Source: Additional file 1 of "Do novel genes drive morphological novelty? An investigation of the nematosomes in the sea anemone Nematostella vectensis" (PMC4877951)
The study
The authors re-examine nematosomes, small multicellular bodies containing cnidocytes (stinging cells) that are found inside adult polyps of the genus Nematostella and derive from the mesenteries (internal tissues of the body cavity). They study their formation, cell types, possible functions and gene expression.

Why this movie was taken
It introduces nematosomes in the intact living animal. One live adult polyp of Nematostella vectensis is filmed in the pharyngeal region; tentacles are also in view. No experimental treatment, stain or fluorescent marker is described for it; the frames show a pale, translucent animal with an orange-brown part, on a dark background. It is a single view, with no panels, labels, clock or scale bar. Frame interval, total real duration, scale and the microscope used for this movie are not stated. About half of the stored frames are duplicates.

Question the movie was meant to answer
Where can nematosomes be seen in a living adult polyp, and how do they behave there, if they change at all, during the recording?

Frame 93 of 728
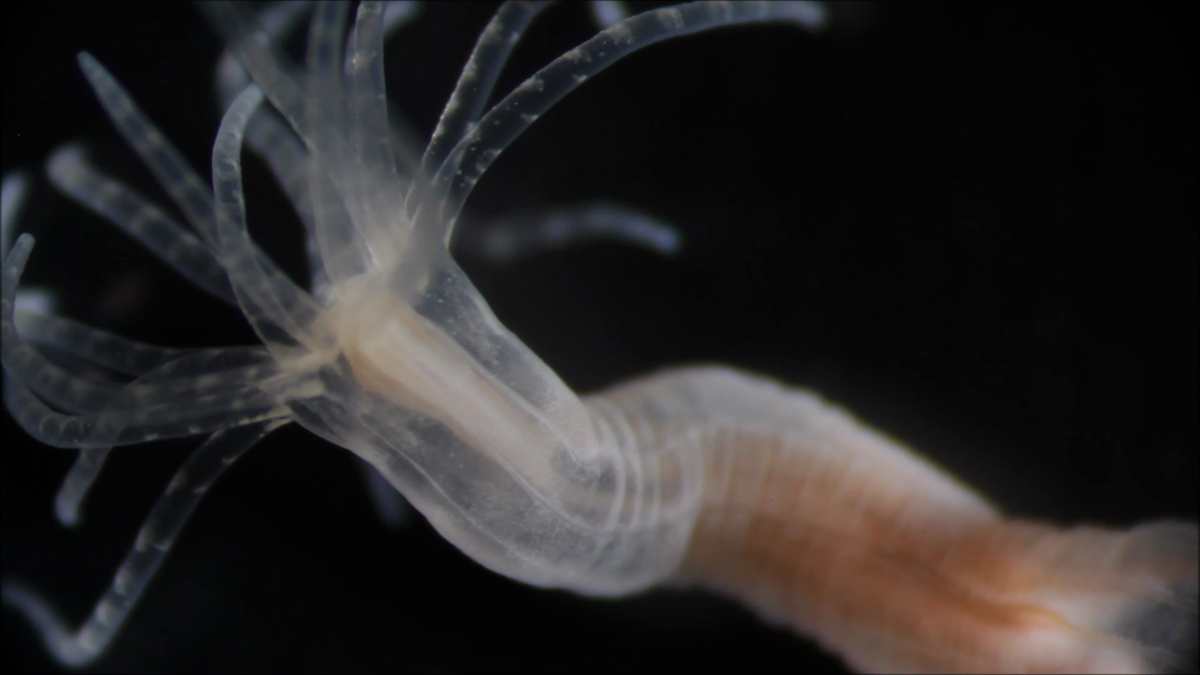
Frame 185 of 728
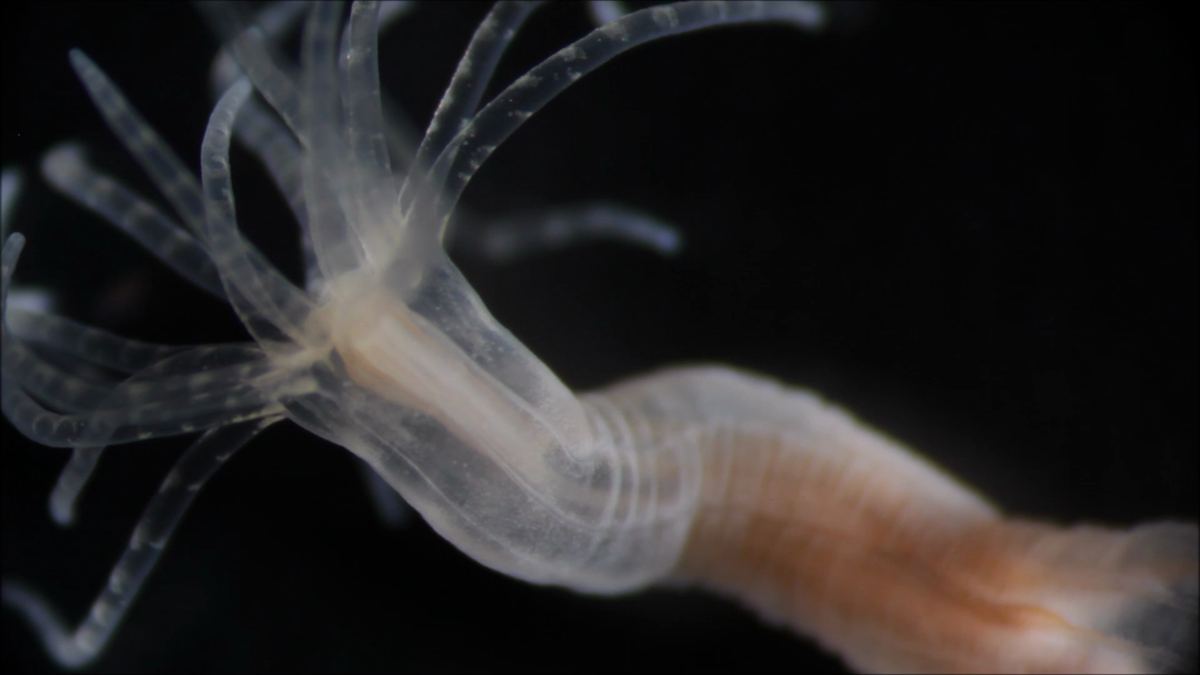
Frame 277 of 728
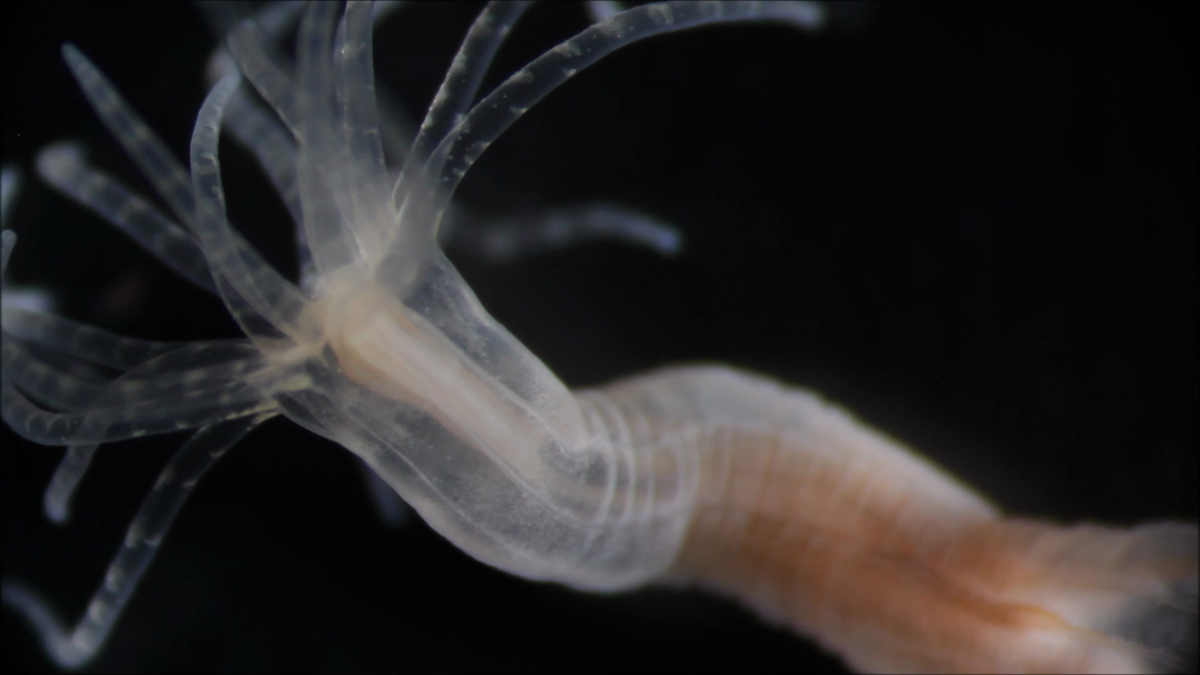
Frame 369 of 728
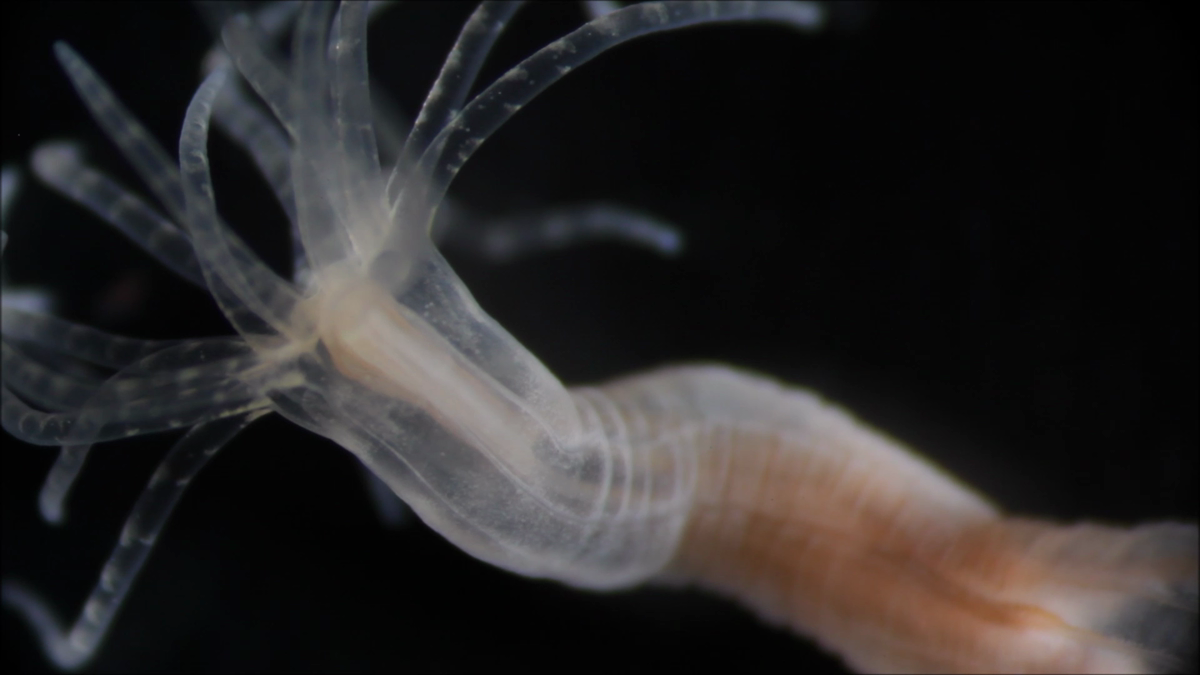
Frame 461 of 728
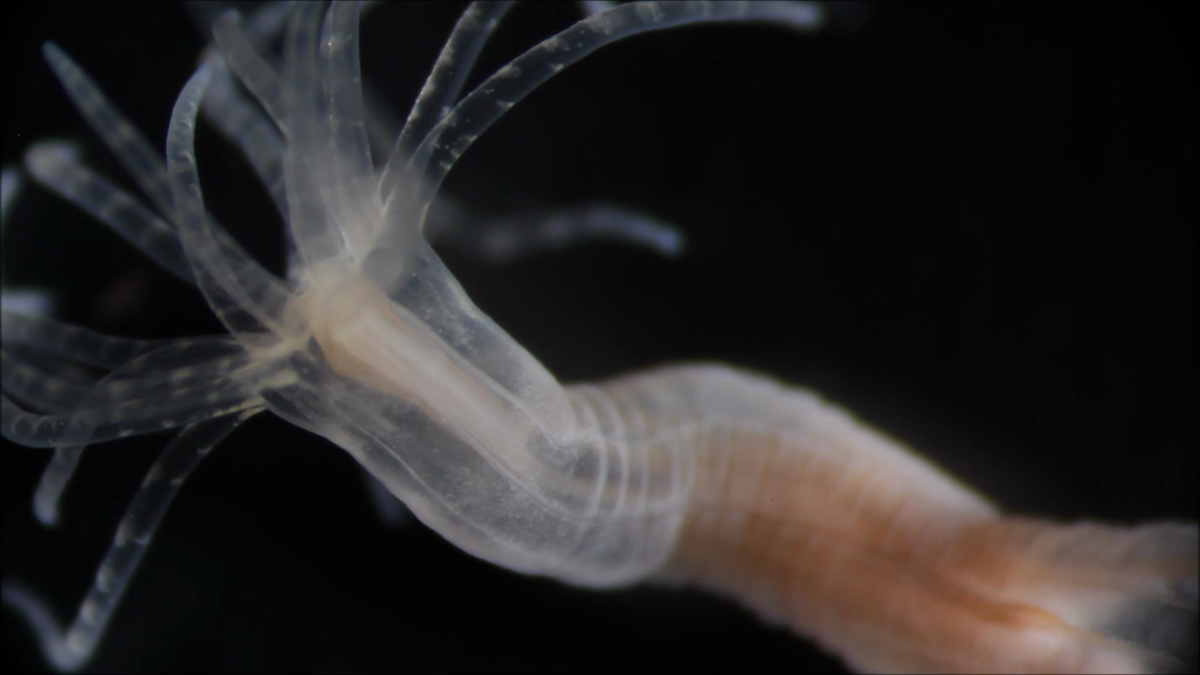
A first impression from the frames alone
Nematosomes run in two opposed lanes with a fixed side for each direction. Tracked bodies go tipward along the trunk-facing side and baseward along the mouth-facing side for most of the recording, in nearly equal numbers (16 against 17 in the notes), while wall bands and fixed spots stay put. Lanes tied to one side suggest that the tentacle lining drives flow with an oral-aboral polarity, or that something partly divides the lumen. Random swimming or a wall contraction would not give this. The background does not describe directed lanes. Ciliary drive is inferred; no cilia are resolved.

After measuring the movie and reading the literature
Anemone tentacle carries two opposed streams of bodies
In one living sea anemone tentacle, small bodies ride outward along the body-facing side (13 of 14 tracks) and back along the mouth-facing side (17 of 17), usually turning round where they drift across the middle.

What could not be tested comes first: there are no beads, no view of cilia, no treatment, no second angle and no second animal. The cause of the motion is therefore inferred.

A sea anemone tentacle is a hollow finger, closed at the tip and open to the body cavity. The first reader said that bodies inside one arched tentacle run outward on the trunk-facing side and inward on the mouth-facing side. I straightened that tentacle, removed its drift using fixed wall marks, and tracked the bodies.

The observation holds. Near the trunk-facing side 13 of 14 tracks move tipward; near the mouth-facing side 17 of 17 move baseward. Speed changes smoothly between them and passes through zero at 55-59% of the width in each third of the movie; position predicts 75% of the variance in velocity in tracks left out of the fit. Eleven of twelve reversals fall in the middle band, which holds 20% of samples. Exceptions: one trunk-side track hovered without going tipward, one reversal lay outside the band, one of five bodies that visited both lanes broke the pattern, and order was weaker in the first 120 frames.

This suits bodies carried by recirculating fluid. In a closed finger, fluid driven one way must return, so two lanes are not surprising; the stable side is the informative part. Cilia on the lining are the likely motor, by analogy with the zebrafish central canal. Contraction cannot easily make opposed streams at once. A complete divider is unlikely because bodies cross over. Nematosomes are densely ciliated and may swim somewhat; without beads this cannot be separated fully. The bodies are presumed nematosomes, but the paper notes that smaller particles circulate too.

Two other tentacles of the same animal agree in projection: one body in one, and 4 of 4 out-and-back tracks in the other, after an edge-detection failure was corrected. Three tentacles in one polyp do not establish a rule. Two other movies were opened and neither could test it; the tentacle movie in Additional file 2 was unavailable.

The source paper reports circulation and movement in the tentacle lumen; I found no lanes or sides in the passages read. Two-way, cilia-linked flow inside tentacles is reported in black corals. This is a well-measured new case of a known kind; what remains new is the fixed side and the velocity profile in one Nematostella tentacle.

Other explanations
1. Nematosomes swim and sort by side (about 10%). For: abundant cilia, type II about 20 um (Fig. 5), and active mobility described in PMC13354778. Against: velocity set largely by place (held-out R2 0.75); 4 of 5 bodies that visited both lanes took each lane's direction. Some swimming on top of flow is not excluded. Not separable without beads.
2. Muscle contraction or pressure pulses (about 3%). Against: simultaneous opposed streams, steady, wall marks fixed after correction.
3. A complete partition in the lumen (about 3%). Against: bodies cross between lanes at several places, with a smooth gradient and no gap. A partial ridge is not excluded. This part of the first reader's interpretation is not supported.
4. Thermal convection from the lamp (about 3%). Orientation and temperature unknown; agreement of three differently pointing tentacles is weak evidence against.
5. Drift, codec or tracking artefact (under 1%). Bodies visible in raw frames, opposite directions coexist after drift correction.

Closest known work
Nearest: PMC13319206 (opened, passages), black corals: bidirectional movement of tracer particles inside tentacles and gastrovascular cavities, attributed to cilia, internal speeds 0-300 um/s. Same: two-way flow inside a hexacoral tentacle. Left as new: Nematostella, a fixed side for each direction in one tentacle, the velocity profile across the width, and turning near the midline; none of these appeared in the passages read.
PMC13111671 (opened, passages): oriented cilia drive internal gastrovascular flow in octocorals and hydroids, citing Harmata et al. 2013, which I did not open.
PMC6989091 (opened, passages): one-sided cilia in a closed tube give bidirectional flow in zebrafish; same physics, different organ.
PMC13354778 (opened, passages): Nematostella nematosomes move actively in the gastric fluid; no tentacle lanes in the passages read.
PMC7467937 (opened by keyword): Nematostella tentacle development; no match for flow, fluid, circulation or cilia.

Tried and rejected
Wall drift as cause: removed, lanes remain. Complete lumen divider: midline crossings speak against it. A contrary value in the left tentacle (outward depth 3 px in one track) was retested with a smoothed edge fit and became 25 px out against 18 px back; the first value came from a per-point edge-detection failure. Other movies: unusable. The neighbouring upper tentacle and other bundled tentacles: too few clear bodies or too much overlap to assign lanes. Absolute speed: no clock or scale. Searches found no paper on lanes in Nematostella tentacles; older anemone monographs are outside the open collection.

